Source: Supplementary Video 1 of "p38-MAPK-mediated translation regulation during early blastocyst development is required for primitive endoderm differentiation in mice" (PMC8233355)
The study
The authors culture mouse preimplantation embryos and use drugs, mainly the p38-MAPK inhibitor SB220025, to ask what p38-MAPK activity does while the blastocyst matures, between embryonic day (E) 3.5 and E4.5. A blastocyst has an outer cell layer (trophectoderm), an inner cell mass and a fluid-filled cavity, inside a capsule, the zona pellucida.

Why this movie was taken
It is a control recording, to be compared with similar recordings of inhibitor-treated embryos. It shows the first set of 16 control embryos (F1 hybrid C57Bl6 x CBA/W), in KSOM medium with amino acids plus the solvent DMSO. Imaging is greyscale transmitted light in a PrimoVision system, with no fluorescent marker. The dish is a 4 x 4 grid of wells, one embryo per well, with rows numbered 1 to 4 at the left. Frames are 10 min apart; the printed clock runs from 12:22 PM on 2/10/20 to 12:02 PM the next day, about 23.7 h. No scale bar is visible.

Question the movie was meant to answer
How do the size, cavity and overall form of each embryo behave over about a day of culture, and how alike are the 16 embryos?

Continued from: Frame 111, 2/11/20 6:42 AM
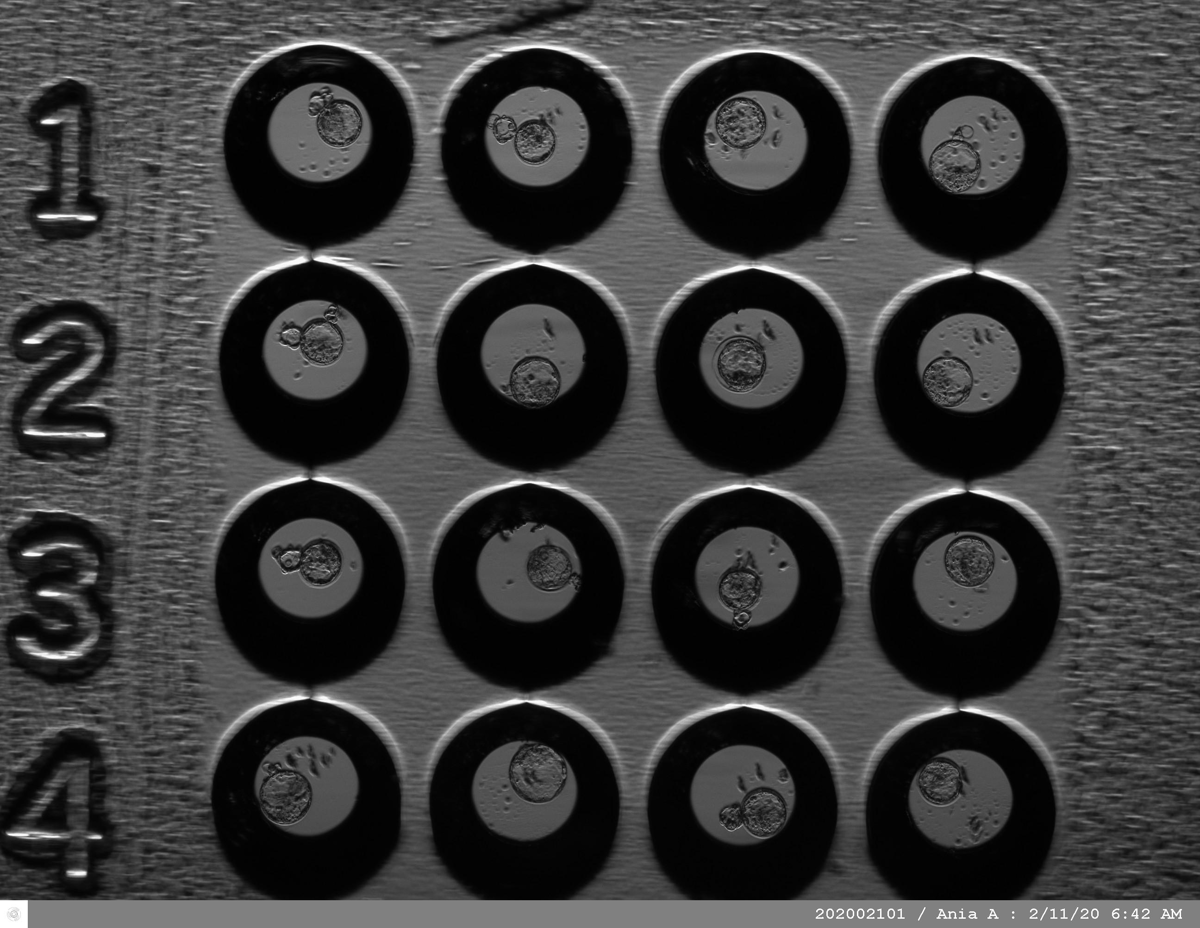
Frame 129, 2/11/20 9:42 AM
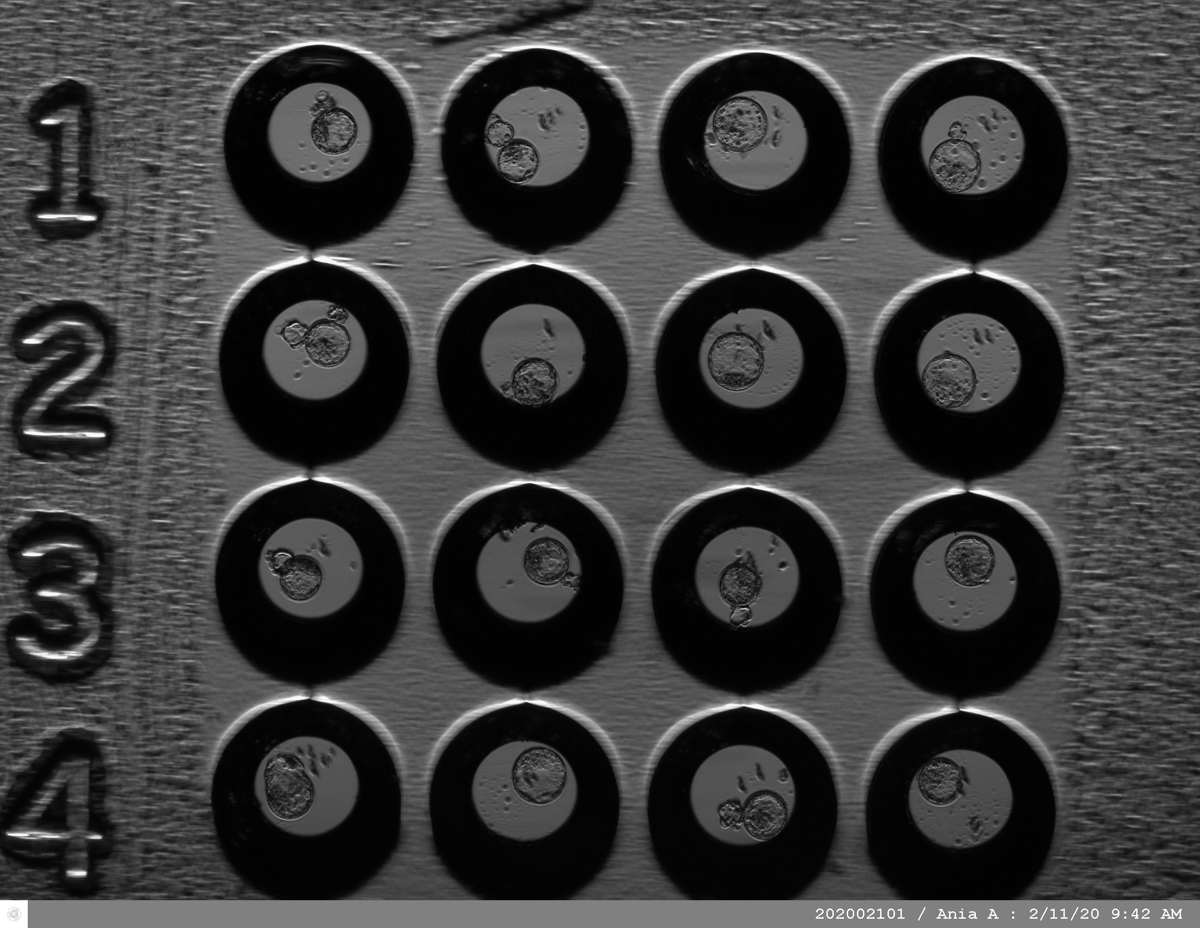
The first embryo of row 4 begins to hatch. It is still round at 7:12 AM, but by 7:22 AM it is oval, with cells bulging out where its small outgrowth has sat since the previous evening. The bulge stays and broadens, and a shallow neck separates it from the rest by about 9:02 AM. Its trophectoderm is probably widening an opening it had already used, which fits reports that fertilised mouse embryos start from the sperm's gap and enlarge it (PMC5911372); whether this opening is such a gap cannot be seen.

The third embryo of row 2 refills after its collapse. Its cells reach the zona again by about 7:30 AM, and embryo and capsule then widen together until 9:42 AM. This trophectoderm also resealed, so collapse looks like a reversible leak rather than lasting damage, and the zona re-stretches as pressure returns. The third of row 1 and fourth of row 2 also widen.

The second embryo of row 2, at its widest at 7:42 AM, shrinks by 7:52 AM and again by about 8:32 AM, leaving a clear rim, and recovers little by 9:42 AM; its small outgrowth persists. The second of row 1 shifts with its cluster attached, supporting a physical connection through the zona. No embryo has fully hatched.

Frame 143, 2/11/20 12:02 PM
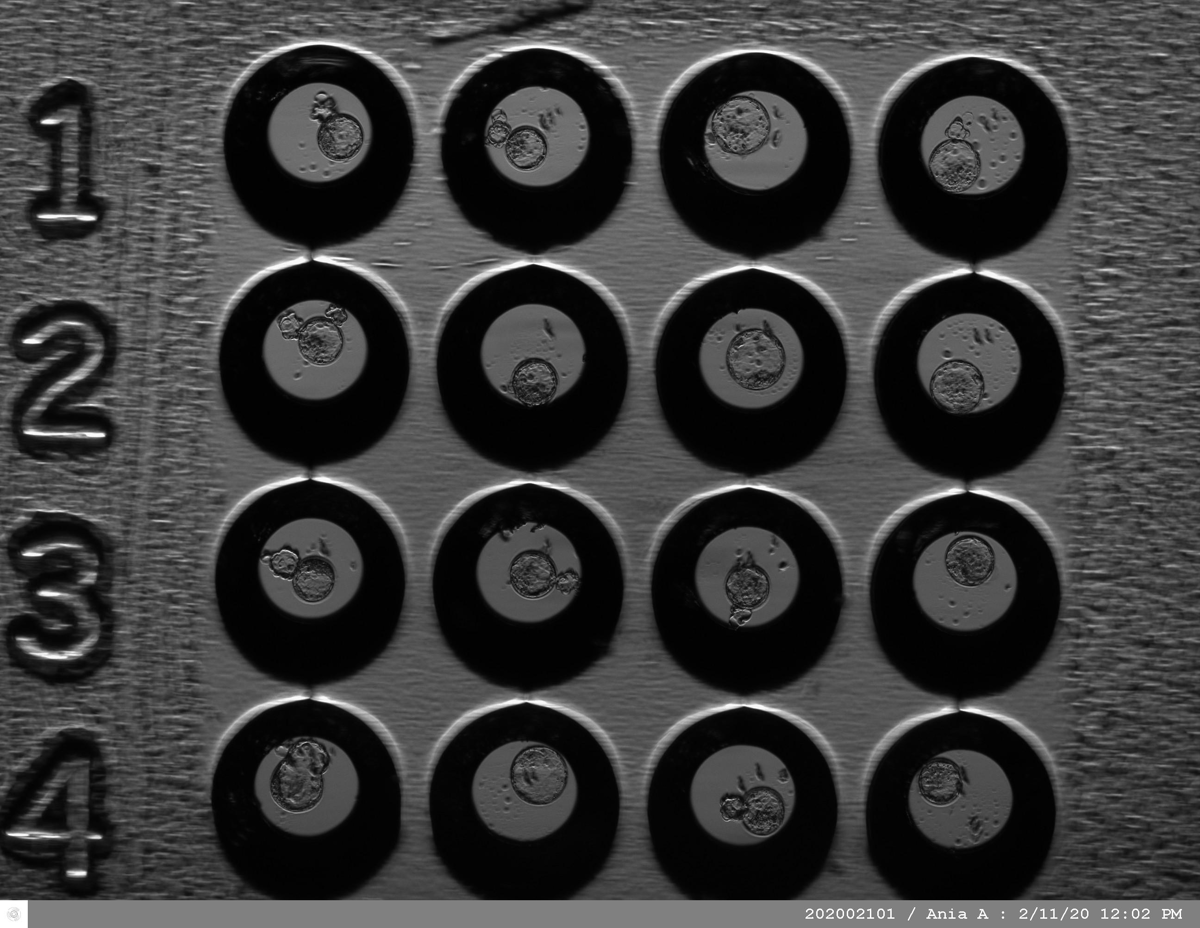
The first embryo of row 4 continues to hatch. Its outer lobe, already separated by a neck, enlarges between about 10:22 and 11:30 AM, and by 12:02 PM a clear waist divides two substantial parts. Cavity pressure and trophectoderm movements are probably squeezing more cells through the opening; the part outside meets no resistance from the zona and can swell freely.

The clusters beside the first and second embryos of row 3 also become more prominent and stay next to their shifting embryos, supporting continued herniation, although turning contributes to the view. The second embryo of row 2 spreads back toward its zona, suggesting slow, partial recovery. The third of row 1 is again as wide as before its collapse by about 10:22 AM, seven hours later, and with the third of row 2 it is among the widest, so their trophectoderm holds fluid well.

After almost 24 hours, similar-sized embryos have diverged into expanded, herniating and compact forms, yet none has fully escaped its zona. Collapse and recovery therefore occur with p38-MAPK uninhibited, an important baseline for judging the inhibitor.

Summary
The trophectoderm, in mouse embryos generally, pumps ions inward, draws in water and seals it with junctions, so cavity size reflects filling minus leakage and the zona's resistance. Three embryos probably had cavities from the start, others soon after, and several were about a tenth wider by 3:02 PM. Outgrowth began as early: buds beside five embryos appeared or grew by 2:02 PM, before much expansion, and later swelled and shrank, probably as herniating cells or blebs. Collapses interrupted filling. The first of row 2 leaked between 2:32 and 2:42 PM, the third of row 2 shrank by 6:12 PM, and the third of row 1 collapsed between 2:42 and 2:52 AM, closing its gap by about 5:12 AM but regaining full width only at about 10:22 AM. The third of row 2 collapsed again between 5:52 and 6:12 AM and refilled. These trophectoderms evidently regained a working seal. From 7:22 AM the first of row 4 bulged out at its earlier outgrowth and became two-lobed, probably hatching, but no embryo fully escaped.

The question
The movie answers partly. Size and form are clear: similar round embryos at 12:22 PM have diverged by 12:02 PM the next day. Five end expanded without an obvious large outgrowth (third in row 1, third and fourth in row 2, fourth in row 3, second in row 4), about a third to nearly a half wider. About eight bear discrete outgrowths, but some of these, such as the fourth of row 1, also widen by about a third, so the two outcomes overlap. One is two-lobed, and the second of row 2 and fourth of row 4 end only about a sixth wider. Cavities are answered less well, because turning and granular cells hide them. Without inhibitor-treated embryos, the role of p38-MAPK cannot be judged here; in earlier work SB220025 reduced blastocyst expansion and hatching (PMC3617173).

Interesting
Outgrowth precedes expansion. The second embryo of row 1 extends a process within ten minutes and withdraws it by 1:42 PM, and four others bud or swell within two hours. Zona openings that already exist, such as the gap left by the sperm where fertilised embryos tend to start hatching (PMC5911372), could guide this. Confidence is high for the timing and low for the opening. Marking the sperm entry site, and staining outgrowths for CDX2 and cell death, would test it.

An early outgrowth may choose the hatching site: the first embryo of row 4 hatches where its bud had sat for about ten hours. Confidence is moderate for this embryo, low in general. Longer recordings, with small laser openings as controls, would test it.

The most obvious collapses occur in the two widest embryos, suggesting a junctional tension limit, but smaller ones collapse too and large cavities make collapse easier to see. Confidence is low. Measuring cavity pressure and junction reporters, with pumping slowed by ouabain, would test it.

